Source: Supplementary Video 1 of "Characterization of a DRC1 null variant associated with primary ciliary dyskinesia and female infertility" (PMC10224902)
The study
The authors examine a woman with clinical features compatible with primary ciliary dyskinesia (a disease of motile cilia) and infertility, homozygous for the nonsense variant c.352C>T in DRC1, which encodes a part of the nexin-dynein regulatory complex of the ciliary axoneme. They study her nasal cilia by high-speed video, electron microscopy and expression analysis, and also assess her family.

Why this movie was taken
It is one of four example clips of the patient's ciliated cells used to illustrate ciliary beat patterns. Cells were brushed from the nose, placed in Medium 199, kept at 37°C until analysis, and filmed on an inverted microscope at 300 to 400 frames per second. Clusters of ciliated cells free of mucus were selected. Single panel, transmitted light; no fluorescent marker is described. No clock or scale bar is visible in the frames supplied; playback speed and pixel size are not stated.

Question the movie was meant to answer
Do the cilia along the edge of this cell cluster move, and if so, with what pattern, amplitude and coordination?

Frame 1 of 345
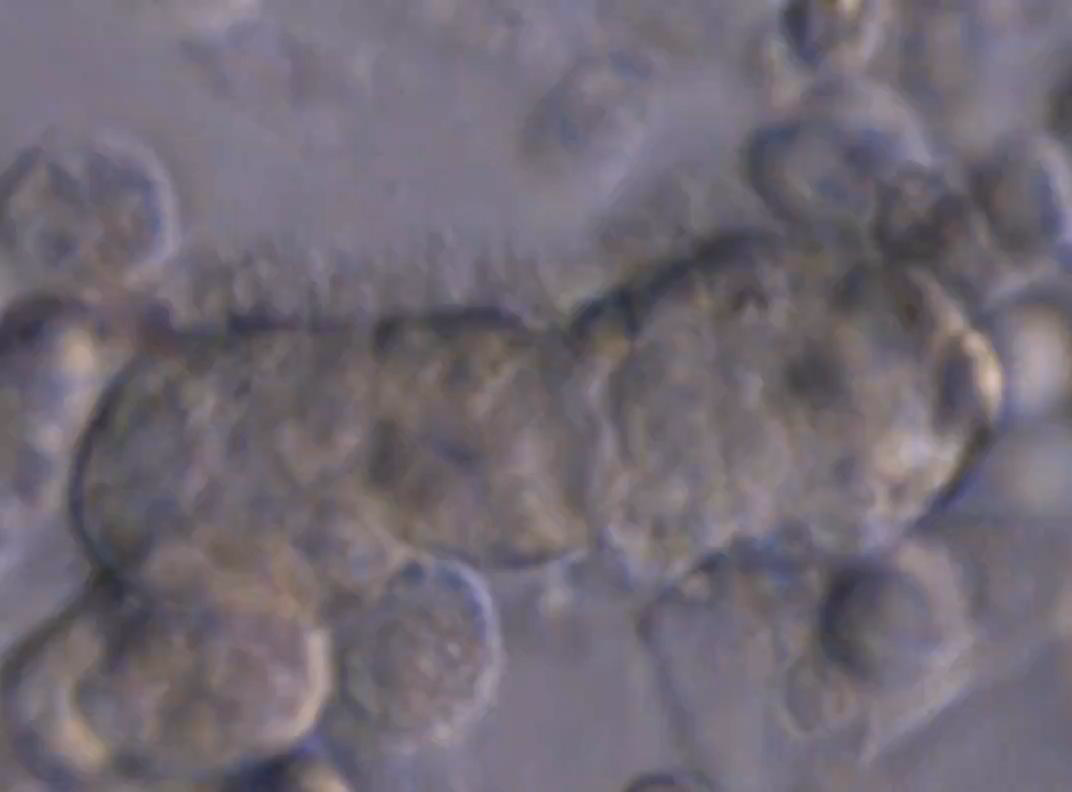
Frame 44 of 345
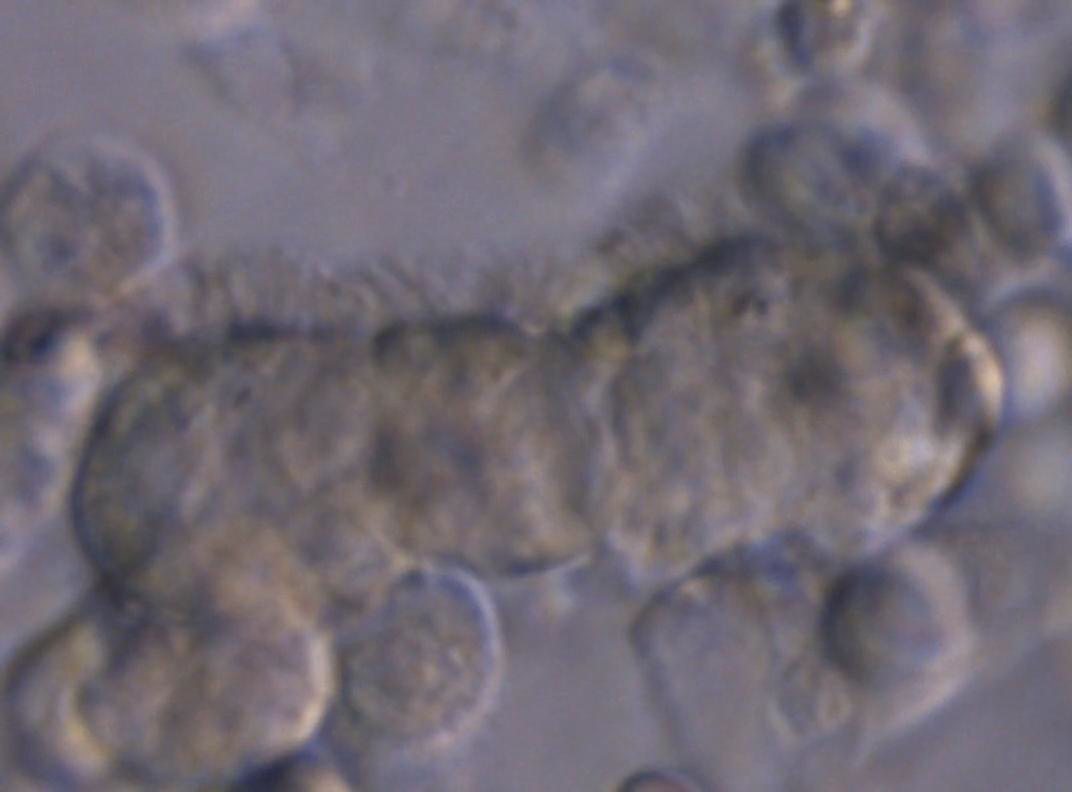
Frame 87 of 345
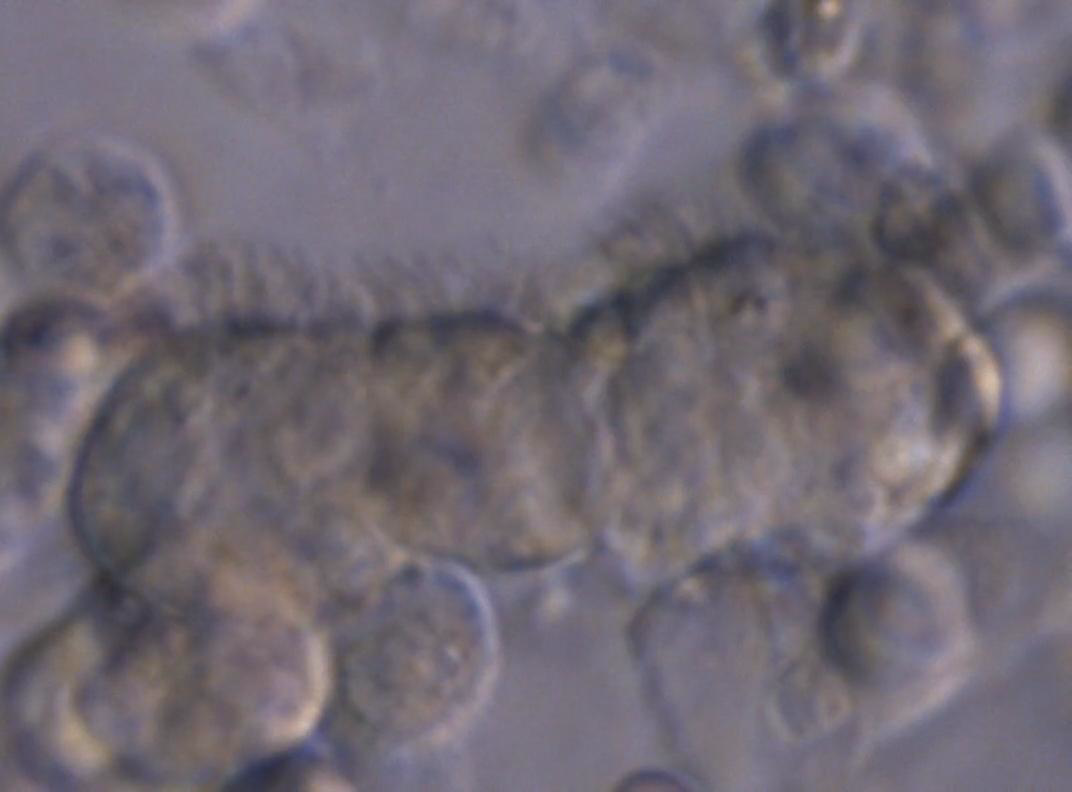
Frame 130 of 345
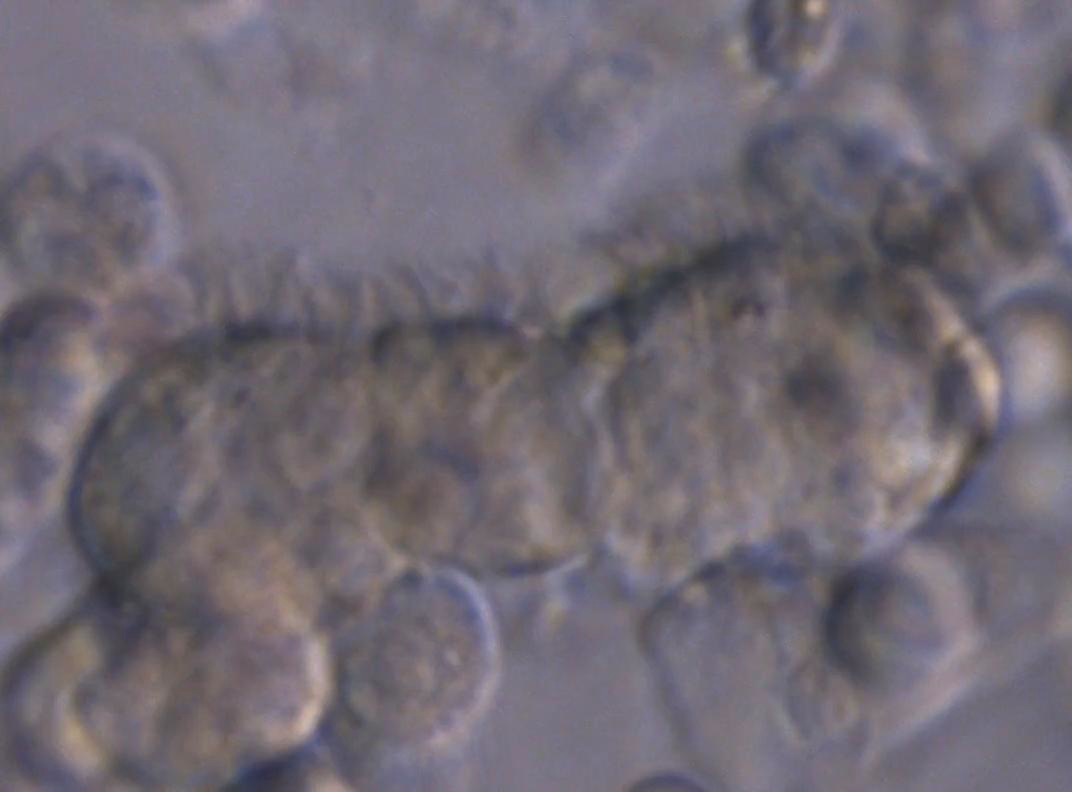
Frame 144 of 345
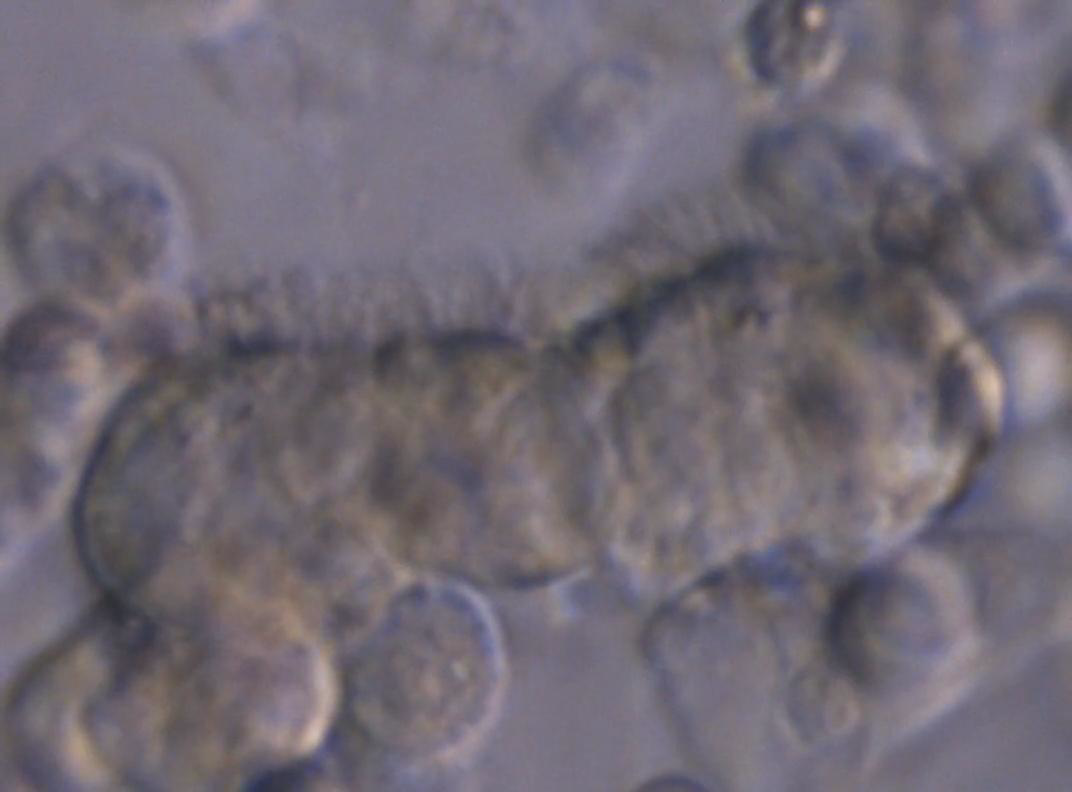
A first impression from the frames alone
Shallow-beating cilia still rock their own tethered epithelium once per beat, so the cluster may act as a force gauge. Seen: the flatter end swings through about a fifth to a quarter of a ciliary length for the whole clip. The bulging end moves about a third as far, and the pale free cell hardly moves. The swing shares the recurrence period of ciliary posture (about 20 frames early, about 8 later). Inference: the beat drives the rocking, which requires many cilia to push with some common phase even though neighbouring patches differ in posture. A small visible bend therefore does not mean negligible force. The residual rocking could separate force output from waveform, which ordinary beat-pattern scoring does not do. It is not shown which cilia push.

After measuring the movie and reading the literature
Nasal cell cluster rocks while its cilia beat
In all three of one patient's clips with moving cilia, and not in the single clip with still cilia, the brushed cell clump sways at roughly the pace of the beat, but locking to the beat was not shown and the sway does not rank with beat quality.

The decisive tests cannot be run here: stopping the beat in the same cluster, measuring its tether, or filming other donors. The one that can, phase locking between cilia and tissue, was not found. What follows is narrower than the first reader's claim.

The rocking itself is real. In the slow opening of Video 1 the strip swings up and down by about 6 px at its left end, 3 px at x=760 and about 1 px at the right. Its interior keeps one phase and moves almost as a rigid body. Cells below and upper left swing with it, so an aggregate is moving. The pale cell is not still: it moves about as much as the bulging end. Some far-right patches barely move, which excludes stage vibration in this clip.

The reported change of period is most likely a playback change near frame 67, on top of duplicated frames; Videos 2 and 4 also begin slowly.

Across the paper's clips, 3 of 3 clusters with moving cilia sway and 0 of 1 with immotile cilia does; median local movement is 3.6-3.7 px in Videos 2 and 4 against 0.42 px in Video 3. Sway and fringe periods are close but not equal. I infer ciliary drive at about 80%. One immotile cluster could simply be stuck down, drive from cilia or flow elsewhere remains open, and vibration is less firmly excluded in Videos 2 and 4, where all tissue moves and faint background shows 0.8-2.2 px.

Phase locking: tissue motion explains the fringe no better than time-shifted data (p=0.21-0.29). An artificial locked sway of 2 px would have been detected, 1 px would not. The test also responds in tissue, empty fluid and the immotile clip, and is null in the normal clip, so it proves little either way. Patch tracking is no better, and a sway every second beat is not excluded. Many cilia pushing in phase is neither shown nor required.

Sway relative to ciliary length is about 6% in the stiff clip and 4% in both others: it does not follow beat quality, so it is not a force gauge here.

The source paper labels the clip 'stiff'; the passages read and figures viewed (2 and 6) do not treat sample motion. Periodic motion of nasal cell groups is already known as something to stabilise away, and cilia-spun nasal spheroids are in print. What is left is one more case, in a DRC1-null patient, and a practical reminder to remove tissue motion before scoring amplitude.

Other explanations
1. Stage or camera vibration. Against in Video 1: motion falls from about 6 px to 0.1-0.3 px in some far-right patches. Less firmly excluded in Videos 2 and 4: every attached tissue patch moves (about 2.6-6 px in 4, 3.3-4.2 px in 2), and low-contrast background patches move 0.8-1.7 px and 1.5-2.2 px, part of which is tracking noise. The immotile clip shows only small jitter. About 4%.
2. Drive by cilia or currents elsewhere: an object at x=830,y=60 moves 4.9 px in phase, surrounding cells move too, and no scored cilium was shown to lead. Still ciliary in origin perhaps, but not by the cilia seen. About 15%.
3. Fringe period partly borrowed from tissue motion: residual 18-frame power is present in body and fluid controls after registration, and both controls correlate with body motion. Fringe power is 3-5 times the body control's. This weakens 'same period', not the sway.
4. One sway per two beats: fringe peak at 8.8 frames. A cilium crossing a pixel twice per stroke gives the same doubling; the clearest patch has autocorrelation 0.48 at 18 and 0.19 at 9, slightly favouring one per beat. Duplicate/codec timing near 8 frames interferes. Undecided.
5. Attachment differences: the immotile cluster may be stuck rather than unforced; one clip cannot tell.

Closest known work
Nearest: PMC11354199 (opened passages) reports that Schneiter et al. showed a freshly excised group of nasal epithelial cells with quasi-periodic motion superposed on ciliary function, which distorted the frequency spectrum until stabilised. Same: periodic motion of a nasal cell group under beating cilia. Differs: treated as a nuisance; the passages give no comparison across beat patterns and no DRC1. The Schneiter paper itself was not found or read.
PMC4518898 (opened): rigid stabilisation of nasal brushing video before beat analysis.
PMC5364668 (opened passages): some healthy nasal spheroids spin by their own cilia; steady rotation, not rocking.
PMC8647008 (opened passages): CCDC65-mutant organoids beat stiffly without mucosal spin, so output was already read apart from presence of beating.
PMC5510807 (opened passages): shear from bead tracking as an index of beating efficiency.
Left as new: measured rocking in clips of a DRC1-null patient (3 motile, 1 immotile), including a stiff-beating one.

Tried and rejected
Rejected: whole-field vibration in Video 1 (graded motion). Rejected as biology: the 20-to-8-frame period change (probable playback change). Rejected: force gauge (sway does not rank with beat pattern, n=1 each). Inconclusive: local tip tracking, 22 patches: only the two at x=285 (tip p=0.02, mid p=0.04) pass early, about what chance allows, and one tip patch late is marginal (x=390, p=0.047) (it crashed before its controls; a check gave no output). Inconclusive: variance test, now run with injected positive controls and tissue/fluid controls; it is sensitive to 2 px but not specific. Inconclusive: 2:1 beat-to-sway reading. No tether point claimed: the fitted zero lies outside the frame (x about 1300).

